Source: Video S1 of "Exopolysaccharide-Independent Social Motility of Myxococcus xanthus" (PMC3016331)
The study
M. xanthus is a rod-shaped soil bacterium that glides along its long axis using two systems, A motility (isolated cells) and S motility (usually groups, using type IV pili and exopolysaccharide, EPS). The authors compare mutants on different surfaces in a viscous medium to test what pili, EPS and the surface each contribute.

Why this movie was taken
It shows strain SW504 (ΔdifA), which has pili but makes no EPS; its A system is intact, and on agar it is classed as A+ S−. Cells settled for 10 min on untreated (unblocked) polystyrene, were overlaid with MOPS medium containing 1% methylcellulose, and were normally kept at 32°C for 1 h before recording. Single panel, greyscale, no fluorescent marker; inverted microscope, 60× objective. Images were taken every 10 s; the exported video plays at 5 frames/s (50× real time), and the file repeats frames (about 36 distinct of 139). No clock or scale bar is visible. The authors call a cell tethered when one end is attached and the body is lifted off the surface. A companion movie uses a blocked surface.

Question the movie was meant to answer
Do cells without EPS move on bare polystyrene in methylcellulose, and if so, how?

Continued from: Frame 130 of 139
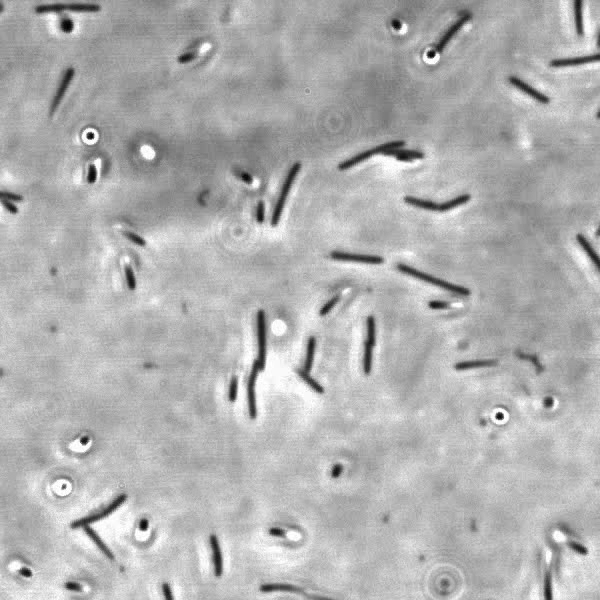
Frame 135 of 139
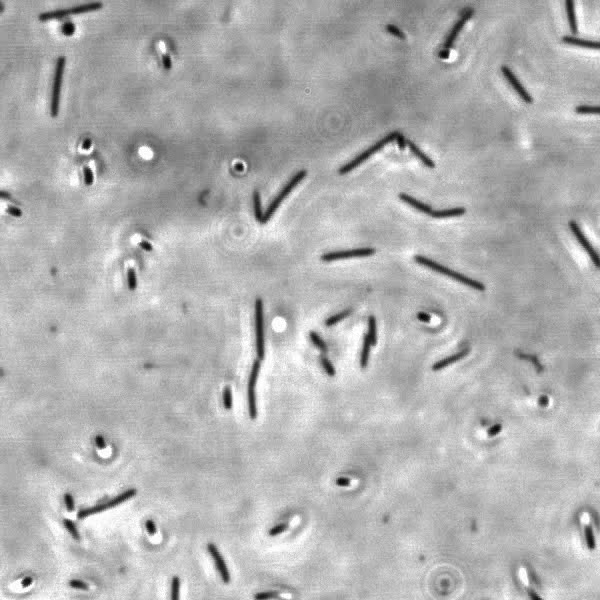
The EPS-free cells keep making new contacts, often pole to pole, within about 10 s of old ones breaking. The former cluster's two rods slide further apart lengthwise, one also turning, so their release holds. Above centre, a long rod swings until its low pole meets a short neighbour in a V, while two rods higher up splay into a roof shape with a tilted cell at the apex. Polar pilus pulls could drive these swings, but chance collision would explain the meetings.

The notched rod's halves now slide past each other until they overlap side by side over about a fifth of the former rod. They are thus free of each other, which supports the reading that two sisters have just separated; two cells that had merely stayed aligned end to end are the alternative. The bent cell at the right turns as a whole while largely keeping its mid-body angle, still consistent with a septum.

Posture remains labile: a near-upright cell at the lower right lowers itself, while a tilted one above it rises and shifts. These changes differ from cell to cell, so flow remains unlikely.

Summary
*M. xanthus* cells without EPS stay attached to bare polystyrene, often by one pole, and move as individuals. From other work, retracting type IV pili pull a cell by one pole, whereas A motility drives it through adhesions along its flank; neither is visible here, and A motility is reported inactive in 1% methylcellulose (PMC4731782). The recording covers just under 5 min. At the start, cells lay flat or stood tilted on one pole. Within 20 s both kinds moved, and by about 1 min a tilted cell travelled without lying down. By about 1.3 min, flat cells were swinging, bending and shifting sideways as well as gliding, and cells repeatedly switched between flat and raised. From about 3 min several cells crossed in a central cluster, which loosened by 3.5 min and released its last pair by about 4.7 min. Cells moved in different, often opposite, directions, so flow cannot explain the traffic. Near the end one notched rod came apart into two halves, probably sisters. Polar pilus pulls are the likely motor in both postures.

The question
Yes: cells lacking EPS move on bare polystyrene in methylcellulose, both by gliding flat and by travelling tethered on one pole. The movie clearly answers whether they move (frames 6, 15 and 54) and what posture they use. It only partly answers how. Travel while tilted (frames 25, 54, 83 and 106) and sideways or one-way swings (frames 35, 44 and 116) favour pili gripping plastic without EPS. Pili are unseen here, but other work closes much of the gap: in 1% methylcellulose, cells unable to retract pili do not move although their A system is intact (PMC3158785), and A-motility mutants move while pilus-less ones do not (PMC3776727). The companion movies agree. The same strain on blocked polystyrene lies flat and scarcely shifts, a typical flat cell moving about 2% of its length per 10 s against about 13% here, so an unblocked surface matters. A mutant lacking A motility (ΔaglZ, with EPS) still travels and stands up on unblocked plastic. What methylcellulose contributes, the speed in micrometres, and some identities and passive pivots remain open, because there is no methylcellulose-free control or scale bar and sampling is every 10 s.

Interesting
Tilted cells travel. From other work, upright *M. xanthus* cells in this medium mostly stop moving sideways (PMC4731782), yet a nearly upright cell at the lower right moved about half a body length in 20 s (frame 54). Standing and travel are not tightly linked: that cell leaned over as it went, while another rose nearly end-on without leaving its place (frame 44). I am fairly sure of both cases, not of the cause. Faster imaging with labelled pili would show which pull does what.

Two rods have a weak point at mid-body. The one at the right bends repeatedly near the same place, down to about 70–80° (frames 11 and 116), yet opens to a smooth arc (frames 35 and 73); it shows no clear notch and never parts. The other, below the central cluster, carries a notch midway, kinks there (frame 106), and its equal halves separate and slide past each other (frames 130 and 135). Division is likely for the second and a guess for the first. Membrane dye or FtsZ-GFP, with longer imaging, would decide.

One tethered cell near the centre keeps its place for about 3.5 min (frames 1 to 97) while changing tilt, then, crowded by neighbours, is lost from its site (frames 106 and 116). Its pole was probably held by pili that did not pull it along, until it let go or was pulled off. The long stay is clear; the cause is a guess, and its identity is uncertain once neighbours touch it. Following its pili, or tugging it with an optical trap, would distinguish these.

